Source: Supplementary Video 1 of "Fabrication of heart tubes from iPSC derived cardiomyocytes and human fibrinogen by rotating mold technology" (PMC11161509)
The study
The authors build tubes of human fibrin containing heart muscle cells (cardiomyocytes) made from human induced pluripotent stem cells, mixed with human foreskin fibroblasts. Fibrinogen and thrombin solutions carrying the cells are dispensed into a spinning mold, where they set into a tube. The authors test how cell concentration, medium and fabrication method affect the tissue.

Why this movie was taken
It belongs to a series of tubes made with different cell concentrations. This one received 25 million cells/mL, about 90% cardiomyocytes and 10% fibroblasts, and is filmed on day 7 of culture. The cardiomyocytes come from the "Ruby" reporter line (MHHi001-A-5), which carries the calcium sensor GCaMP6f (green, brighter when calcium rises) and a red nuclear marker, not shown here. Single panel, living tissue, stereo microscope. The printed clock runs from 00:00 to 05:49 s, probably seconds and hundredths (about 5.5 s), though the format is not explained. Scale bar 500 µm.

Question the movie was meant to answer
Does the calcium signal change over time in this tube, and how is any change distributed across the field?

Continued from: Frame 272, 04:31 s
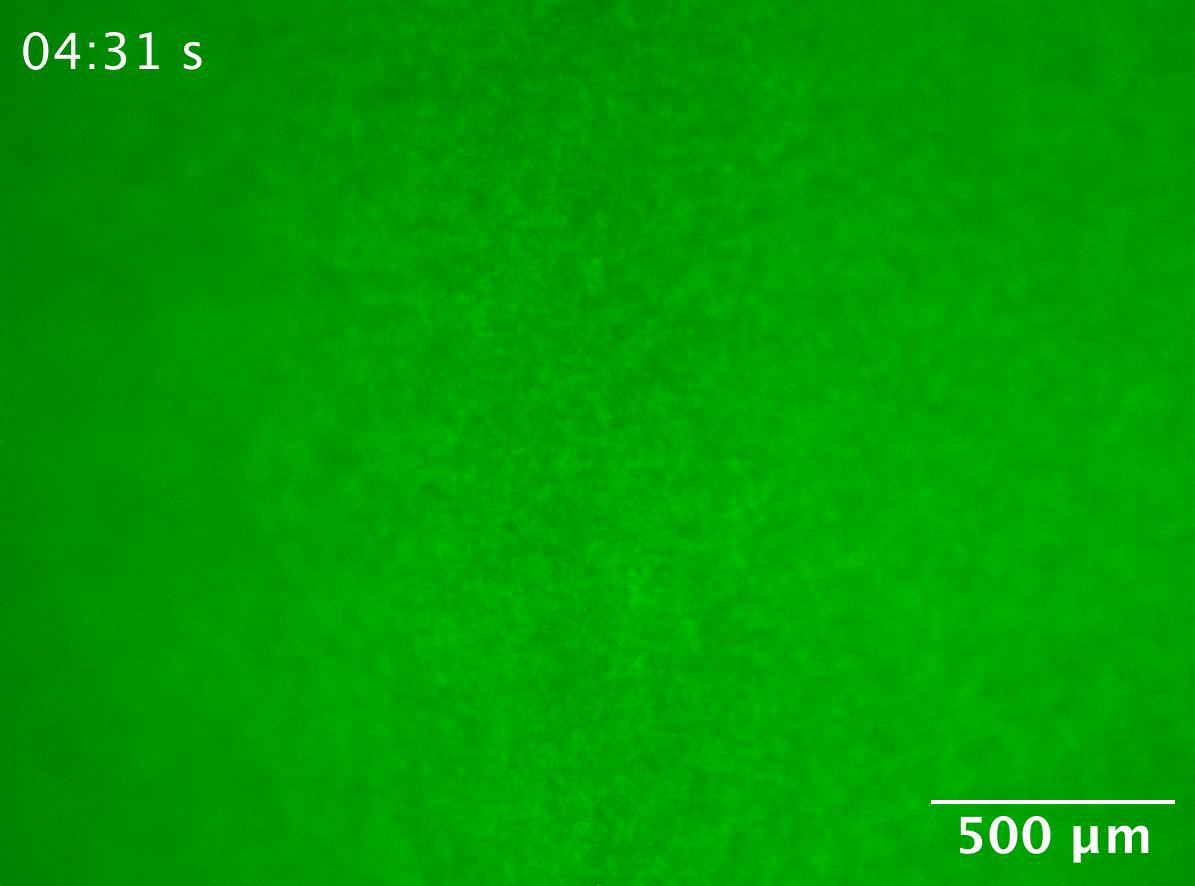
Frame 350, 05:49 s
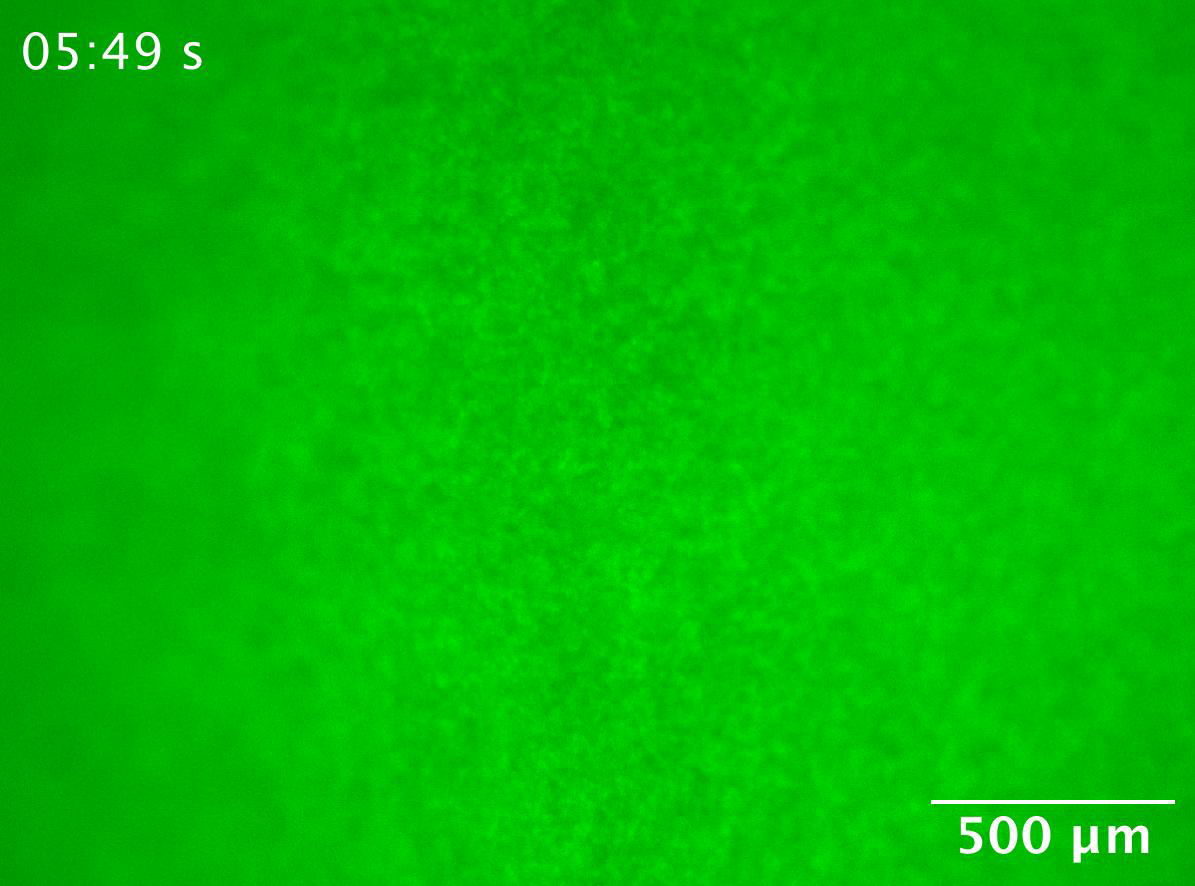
The cardiomyocytes finish clearing their third transient and fire a fourth time. GCaMP6f signal falls to a minimum near 05:14, about 1 s after the third peak (sixtieths assumed). It just begins to rise at 05:23, climbs steeply at 05:31, peaks at about 05:40 and is slightly past its maximum by 05:49. The trough matches the earlier ones within about 2%, so there is little bleaching, and the rhythm stays near 1.55 s per beat. That rate assumes playback in real time, because the clock may be a video timecode.

The image at 05:23 catches the very start of activation. Cells toward one end of the blurred flank have already gained about 9%, while the corner farthest from them has gained less than 1%. The flank side therefore leads this beat as it led the other three, by a few tens of milliseconds, and at 05:49 it is also further into the fall. Excitation probably enters the field from that side and spreads through coupled cells. No silent patch remains.

At 05:49 the whole wall shifts by about 4 µm as one piece. No such step accompanies this stage of the earlier beats, so a bump or drift of the sample is likelier than contraction. These frames still do not show whether each calcium rise drives shortening.

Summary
The iPSC-derived cardiomyocytes in this fibrin wall cycle their cytosolic calcium rhythmically, reported by GCaMP6f. The movie opens partway through a decline. Four fresh upstrokes are first seen at about 00:47, 02:22, 03:57 and 05:23, peaking near 01:05, 02:40, 04:14 and 05:40, with troughs near 00:39, 02:14, 03:48 and 05:14. If the clock counts sixtieths and plays in real time, beats are about 1.55 s apart, roughly 39 per minute, within about 0.05 s of each other. From the foot, each rise takes about 0.3 s; the decline takes 1.0–1.2 s. Troughs and peaks barely change from beat to beat, so bleaching is slight.

In cardiomyocytes generally, L-type calcium entry triggers store release through ryanodine receptors, then SERCA and sodium-calcium exchange remove the calcium; iPSC-derived cardiomyocytes use both the L-type entry and the SERCA-filled store (PMC3069979). That sequence probably explains the fast rise and slow fall, although the sensor's own kinetics stretch both. The whole field takes part in every beat, as expected of gap-junction-coupled cells. The movie shows neither the pacemaker nor the coupling itself.

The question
Yes: calcium signal rises and falls repeatedly, by roughly 50–80% over its trough, and the change spans the whole field, more than 2 mm. The low frame at 03:55 contrasts with bright frames at 00:56, 02:31 and 05:49. Distribution is nearly synchronous: no independent or silent patch is seen, though blur could hide single silent cells. In a statically cast tube of the same study, filmed at higher magnification, cells flash separately and the field average stays flat, so independent firing would be recognisable. The synchrony here is not perfect. In all four beats the blurred flank side starts first and the far corner opposite last, by a few tens of milliseconds.

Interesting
First, the order of activation repeats. At the foot of every rise the flank side is ahead, in the next image all regions gain almost equally, and in the fall the flank is again ahead. That is the mark of a delay more than of a larger local transient. About 35 ms over 2.3 mm would be an apparent speed near 6 cm/s, compared with about 4 and 21 cm/s in paced atrial and ventricular engineered human tissue (PMC6946709). Excitation probably enters from the flank side. I am fairly sure of the order and unsure of the speed, since the camera refreshes only every 0.14 s. A line-by-line camera readout could tilt one axis of the pattern, but not both. Optical mapping at several hundred frames per second would measure it.

Second, clearance occupies most of each cycle, leaving little diastolic plateau. This could mean immature SERCA or store function, but GCaMP6f itself decays with a half-time of roughly 60–290 ms depending on temperature (PMC5138832). I am confident of the asymmetry but not its cause. A faster dye, caffeine release and partial SERCA inhibition, under pacing, would test it.

Third, bright specks move less than about 0.5 µm with the beat while calcium swings strongly; the only larger shift, near 05:49, moves the wall as one piece and does not recur with the beats. Force may be weak, or stiff fibrin or fixed ends may hold the tissue isometrically. Motion in depth could escape notice. Simultaneous force or pressure recording, with blebbistatin as a control, would show whether calcium drives contraction.

